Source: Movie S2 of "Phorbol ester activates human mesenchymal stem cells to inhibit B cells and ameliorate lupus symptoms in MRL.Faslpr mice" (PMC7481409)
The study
The authors treat human bone marrow mesenchymal stem cells (MSCs) with the phorbol ester PMA, a protein kinase C activator, and test in culture and in lupus-prone mice how these cells affect B cells.

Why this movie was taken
It tests the role of the chemokine CXCL10 made by the MSCs. PMA-treated human MSCs were seeded in the left chamber of a culture insert and human blood B cells in the right chamber; the insert was then removed. Panel A: MSCs given negative control siRNA. Panel B: MSCs given CXCL10 siRNA, to knock the chemokine down. Images are transmitted light (10x objective), with no fluorescent marker described. The green line is an overlay, apparently a software track of one cell; the paper does not explain it. The methods state one image every 2 min for 12 h; the small printed clock appears to run from 0 to about 6 h. Scale bar 100 µm.

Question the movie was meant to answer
How do the B cells move over time in each panel, and does the siRNA given to the MSCs make a difference?

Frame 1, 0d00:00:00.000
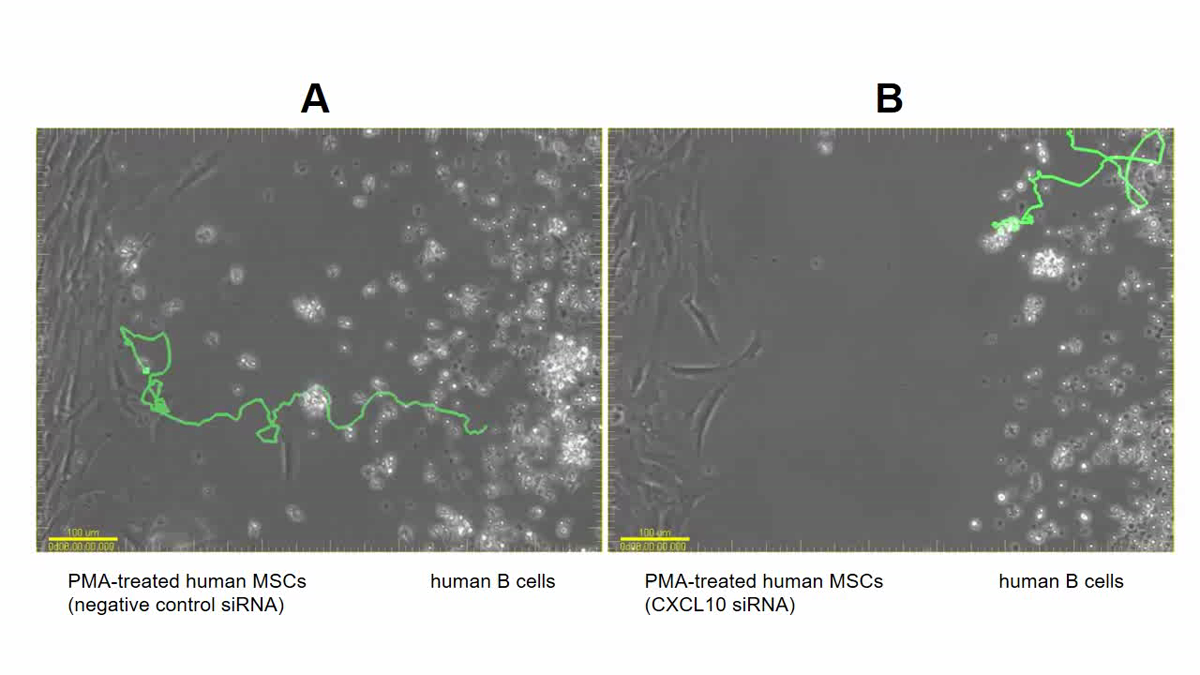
Two human cell types face each other across a gap left by the removed insert. The MSCs are adherent stromal cells, spread and spindle-shaped; the B cells are small, round and loosely attached, many of them gathered in clumps. In other work, CXCL10 binds CXCR3, a Gi-coupled receptor that most resting blood B cells lack and that rises as they become memory or plasma cells (PMC1257429), so that receptor-bearing cells crawl up the gradient. PMA, by activating protein kinase C, probably raises chemokine output from the MSCs. Silencing CXCL10 tests whether this one signal is needed to draw B cells across.

The clock printed in this picture reads 6 h, not zero, so it probably previews the end. With control siRNA, single B cells and small clumps are scattered through the gap almost to a dense MSC sheet. With CXCL10 siRNA, the B cells stop at a front roughly 400 µm from sparser MSCs, leaving the space between nearly empty. This could reflect attraction during those hours, but also uneven seeding, drift of loose cells or fewer MSCs secreting less chemokine. The tracks are already drawn in full, apparently one chosen cell each; the true starting positions must be seen before any of this counts as migration.

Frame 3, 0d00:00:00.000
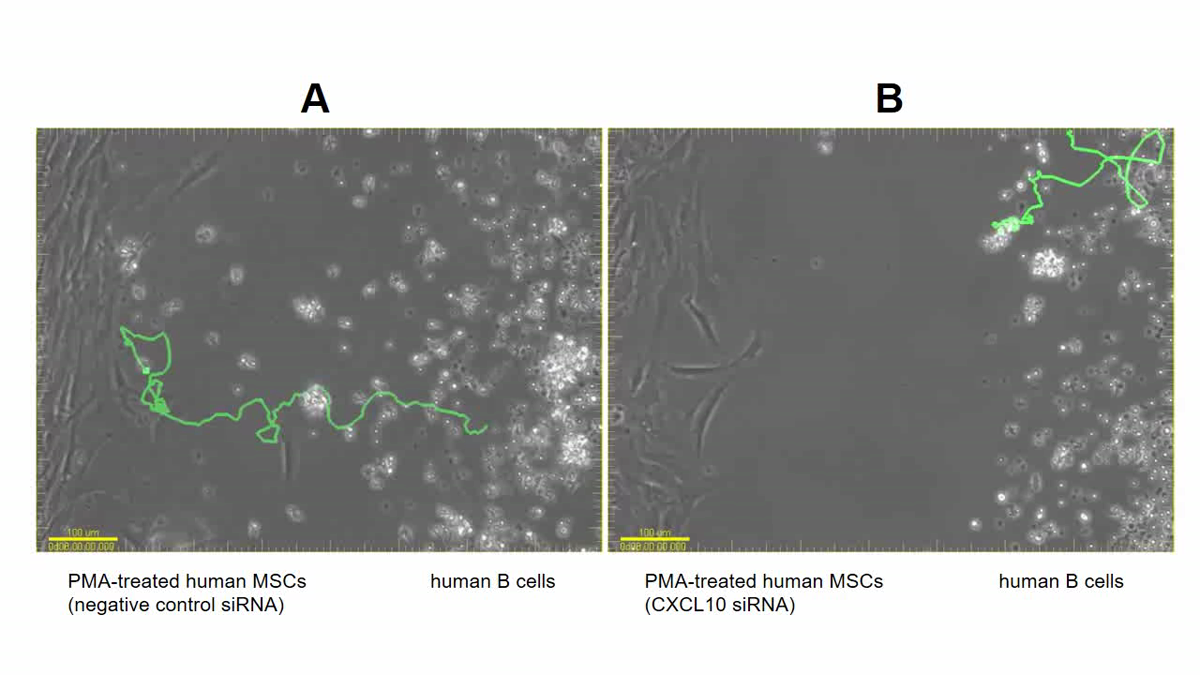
Neither culture has changed: every B cell, clump and MSC keeps its place and shape, and the printed clock still reads 6 h. No biological time has passed, so this stillness says nothing about whether the B cells can move or whether CXCL10 acts on them. It is the same end-state picture held, with B cells spread through the gap beside the control MSCs and kept at a distance from the CXCL10-silenced ones.

One point helps in reading what follows: with control siRNA, the drawn path links the B-cell side to the MSC edge, and its small square marker sits at the MSC end. If the marker shows where the tracked cell is at 6 h, that cell finished near the MSCs. A still path cannot prove which way it travelled, so whether it was drawn toward them has to come from watching it move.

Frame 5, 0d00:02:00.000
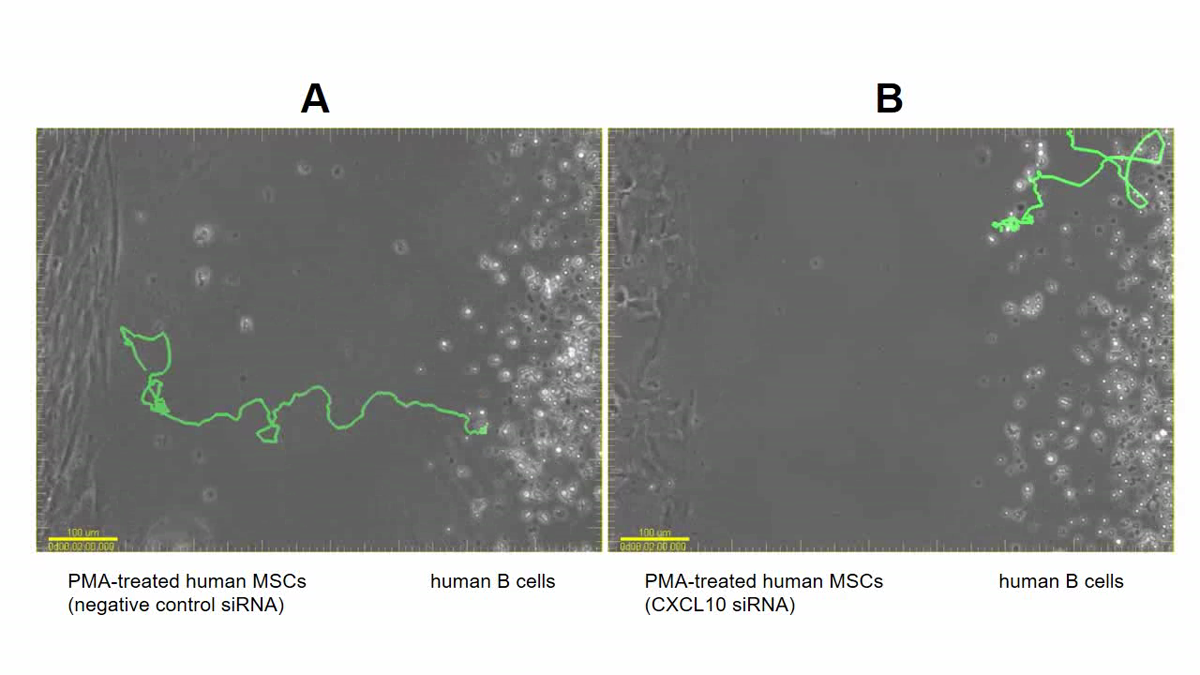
The two cultures are now at their true start, two minutes in, with most B cells still in their seeded zone. The change from the opening picture is not migration: lymphocytes crawl at roughly 10 µm/min in other work, so they could not clear hundreds of micrometres and break up their clumps in two minutes, nor could spread MSCs leave the gap. This confirms that the opening picture was a preview of the end.

Here both B-cell populations form similar fronts, mostly single cells and small groups, roughly 450–500 µm from the MSCs, with a few stragglers already in the control gap. The control MSCs form a denser, aligned sheet; the CXCL10-silenced ones look sparser and ragged, so chemokine output may differ through cell number too. The control track's marker now sits at the B-cell front, so its path runs from there toward the MSCs.

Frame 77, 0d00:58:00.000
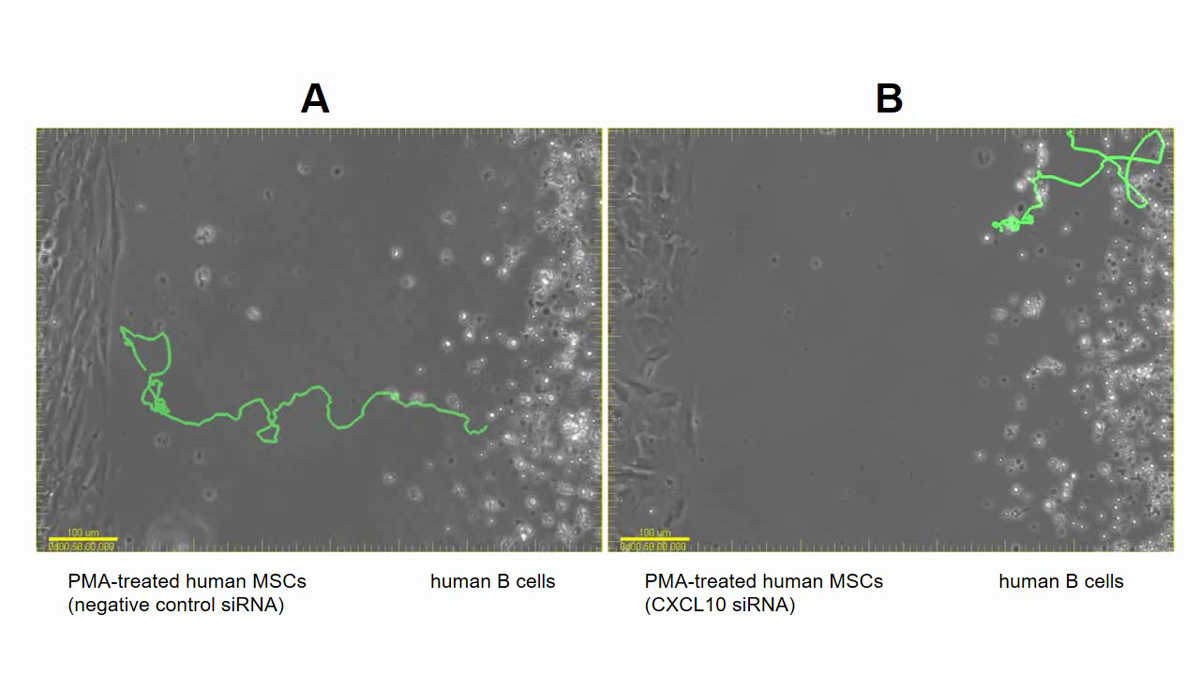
The control B cells have begun to crawl out of their seeded zone toward the MSCs. The tracked cell advances about 130 µm along its path, confirming the direction I inferred from its marker. It dawdles at the front for roughly the first half hour, then goes faster and straighter, averaging 2 to 3 µm/min. That pattern fits a cell that first adheres and polarizes, then holds a persistent leading edge, perhaps as a chemokine gradient builds. Several untracked neighbours also move tens of micrometres into the gap as single cells, so it is not alone, while most B cells stay behind, perhaps because few carry enough CXCR3. Stragglers further out barely shift, which argues against fluid drift.

Facing the CXCL10-silenced MSCs, a few B cells edge forward, but the front and its clumps largely hold and the gap stays almost empty. This early difference fits a role for CXCL10, though spreading from a crowded zone and differing MSC density could contribute.

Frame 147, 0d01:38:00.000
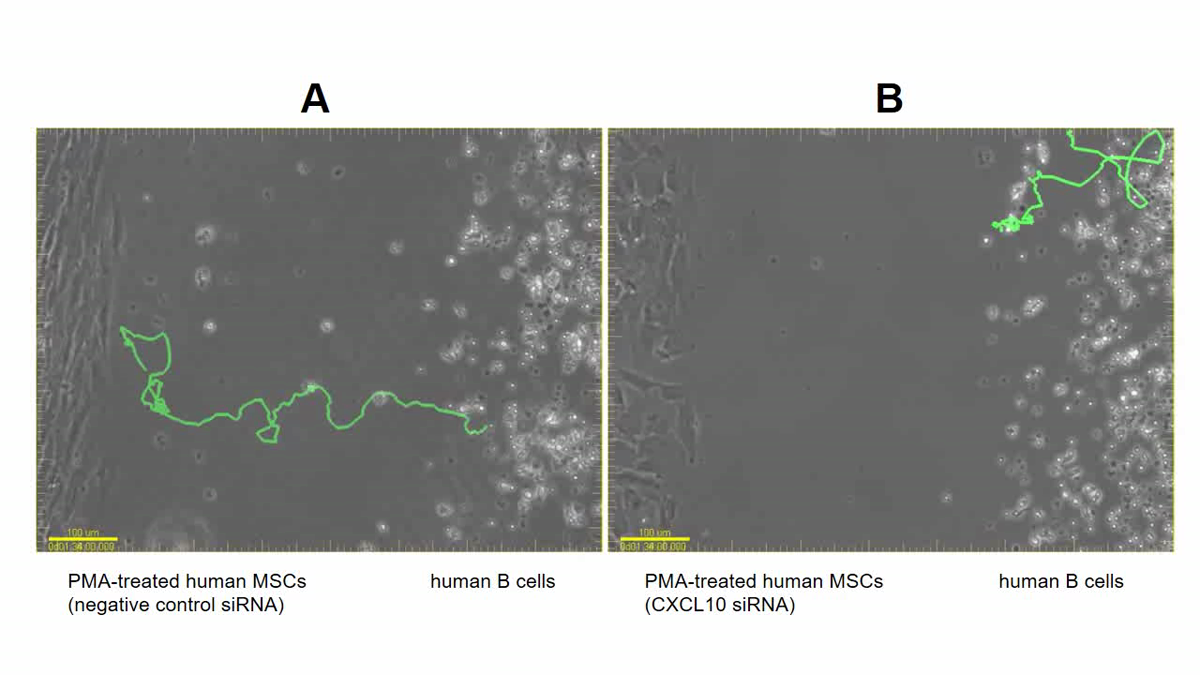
The control B cells keep crossing the gap, by active crawling of individuals rather than a general surge. The tracked cell nets about 120 µm toward the MSCs, but first veers sideways and then swings back, so its path is nearer 175 µm, roughly 4 µm/min. Such weaving suggests a leading edge that keeps reorienting while a bias toward the MSCs, possibly CXCL10, holds. An untracked cell matches its net advance on a straighter diagonal. Another follows the tracked cell for some 50 µm, then stalls, and an outlying straggler, one of those I called nearly still, now moves about 60 µm inward. Other gap cells stay put beside these movers, which argues against flow and suggests differing receptor levels or adhesion.

Facing the CXCL10-silenced MSCs, the front shuffles and clumps without advancing; one cell ventures into the otherwise empty gap. These B cells can therefore move, so what they seem to lack is sustained direction, though sparser MSCs could also weaken the cue.

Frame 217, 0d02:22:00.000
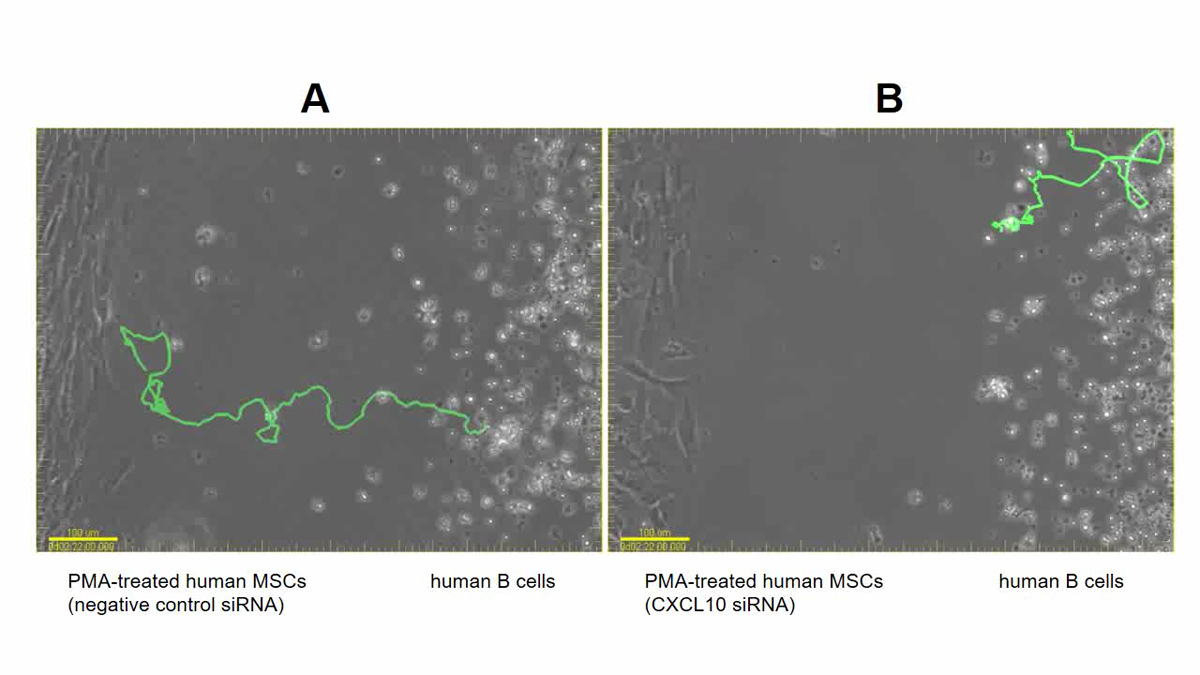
The control B cells keep entering the gap in bursts: they run, then stop. The tracked cell crawls about 65 µm of path in the first 20 minutes, some 45 µm of it toward the MSCs and roughly 3 µm/min, then spends the rest in a small loop that brings it back to almost the same spot. An untracked cell runs some 90 µm over a similar time and then parks, while another closes to within about 80 µm of the MSC sheet. Loss of polarity, followed by resampling of a shallow gradient, would fit such pauses, as would transient receptor desensitization. A clump also shifts several tens of micrometres inward, so the advance is no longer only by single cells.

Facing the CXCL10-silenced MSCs, a compact cluster comes up to the front from behind, probably held together by cell–cell adhesion. One B cell leaves the front and crawls about 115 µm inward past an earlier entrant, near 4 µm/min and so as fast as control cells. A small group also enters across the edge of the field and sits about 260 µm from the MSCs. Most of the front holds. Silencing thus leaves motility, and some entry, intact; what differs is how many cells go, although sparser MSCs remain an alternative.

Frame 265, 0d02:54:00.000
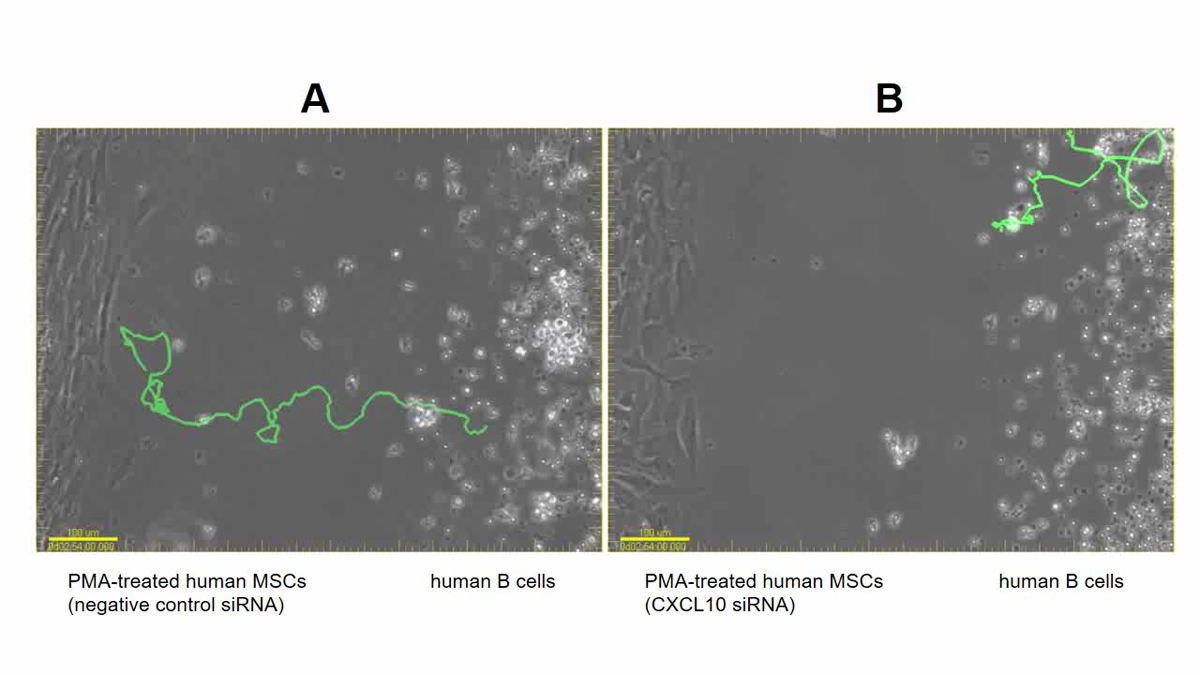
B cells are now crossing as clumps as well as single cells, and in both cultures. In the control, the tracked cell leaves its pause and gains about 95 µm toward the MSCs, so it has regained polarity. One clump darts roughly 95 µm inward, most of it in about ten minutes, then stalls; another advances some 165 µm more steadily. In other work, clusters of primary human B cells can follow a chemokine faster than single cells, depending on the matrix beneath them (PMC5895587), and something similar may help here. Behind them, B cells coalesce into a large aggregate, probably by integrin adhesion.

Facing the CXCL10-silenced MSCs, the compact cluster breaks away and travels fast, near 11 µm/min for the first quarter hour, then stalls and loosens with a net gain of about 140 µm. A small group ahead of it crosses to within about 175 µm of the MSCs, then swings back and is probably absorbed by the cluster. Lower cells come and go across the edge of the field without clear net gain. Silencing therefore does not abolish inward movement. Residual CXCL10, other chemokines or random spread could explain it. Most neighbours stay, arguing against bulk flow.

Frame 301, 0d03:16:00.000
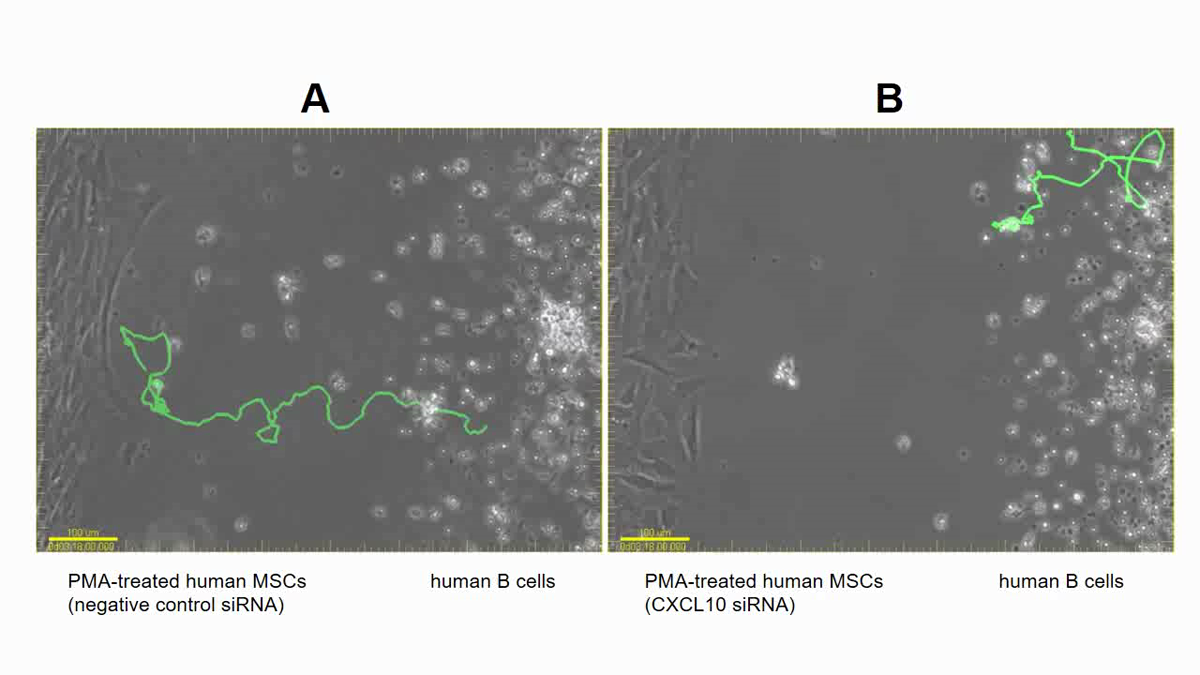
The strongest inward run is now on the silenced side. The cluster that had stalled resumes and travels roughly 200 µm, about 170 of it toward the MSCs, fastest mid-interval; it comes within about 110 µm of them, then turns sideways and slips slightly back. One B cell is left near the cluster's former position, while a lower cell moves some 65 µm back toward its source and its neighbour leaves view. These opposed paths argue against uniform flow. They suggest that residual CXCL10 or another cue still reaches the cluster, or that it wandered; its success alone cannot measure the knockdown. The marker of the tracked cell can now be made out, well back in the seeded zone on a looping stretch of its path, so this cell has not reached the front; most of the front stays put.

With control siRNA, the tracked cell gains about 70 µm in an early run, then halts within about 50 µm of the MSC sheet, perhaps because receptor signalling saturates or adhesion strengthens there. A clump gains about 45 µm and stalls. Behind them, the large aggregate absorbs neighbours and tightens without advancing, so cohesion alone does not produce migration.

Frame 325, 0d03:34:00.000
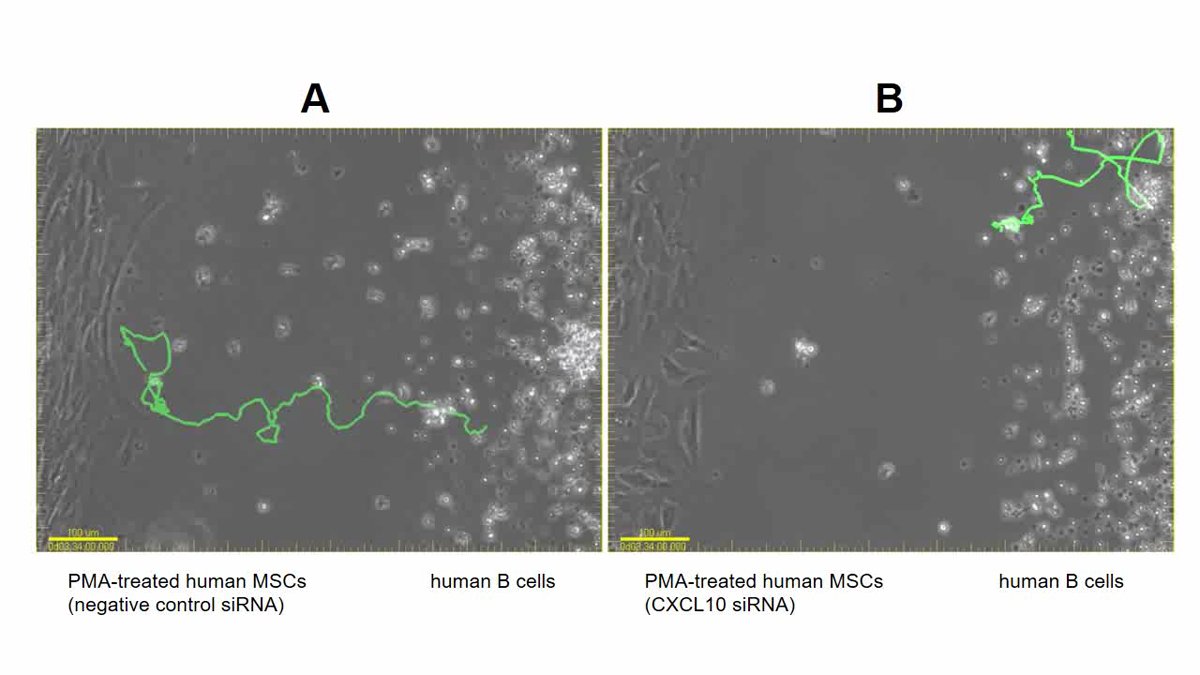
Directed progress has mostly paused, and B cells now tend to turn, split or gather. With control siRNA, the tracked cell stays beside the MSC sheet, which favours retention there, perhaps by saturated signalling or firm adhesion. A mid-gap clump travels about 125 µm almost parallel to the sheet, gaining only some 25 µm toward it. It is therefore motile but poorly steered, as might happen if the gradient there is shallow. A few neighbours gain about 30 µm inward, while the large aggregate shifts slightly backward and another gathers above it.

Facing the CXCL10-silenced MSCs, the leading cluster loses a B cell on its MSC side, then retreats roughly 45 µm diagonally. The separated cell stays behind, so cohesion is reversible and members of a cluster can respond differently. Another B cell, probably from the front, enters the gap by about 110 µm along a bent path. The tracked cell is not idle either: it crawls some 50 µm along the seeded zone within minutes and leaves view, without approaching the MSCs. Silencing leaves exploration possible; the cluster's retreat suggests its earlier approach was not sustained attraction.

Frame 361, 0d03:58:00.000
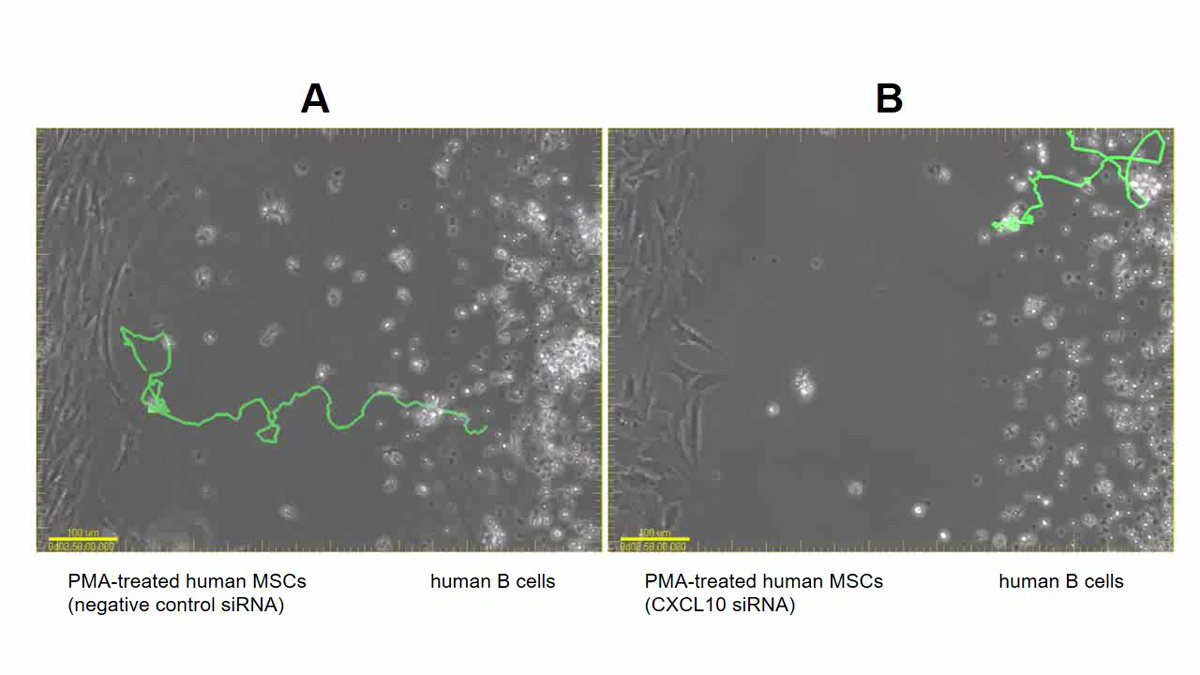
Both cultures continue to explore, and on the silenced side the tracked cell now makes a directed run through the seeded zone. Facing the CXCL10-silenced MSCs, it comes back into view and crawls about 100 µm toward the gap in some 16 minutes, near 6 µm/min and at least as fast as the tracked control cell. The leading cluster meanwhile slides about 50 µm parallel to the MSCs without approaching, and its former member shifts a shorter way alongside. One lower B cell gains about 45 µm, another leaves the front and enters by roughly 95 µm, and an upper one retreats about 50 µm; most of the front holds. Such mixed headings favour weakly guided wandering, though residual cues remain possible.

With control siRNA, the tracked cell hovers beside the MSC sheet, shifting only about 35 µm along it, so it is retained there but still motile. Behind it, one B cell gains about 40 µm inward and then parks. The clump that ran parallel to the sheet keeps reshaping almost in place, an elongated one further back rounds up, and a lower cell backs away by about 35 µm. One aggregate forms in the seeded zone and soon disperses, as expected if adhesion between these cells is weak and reversible.

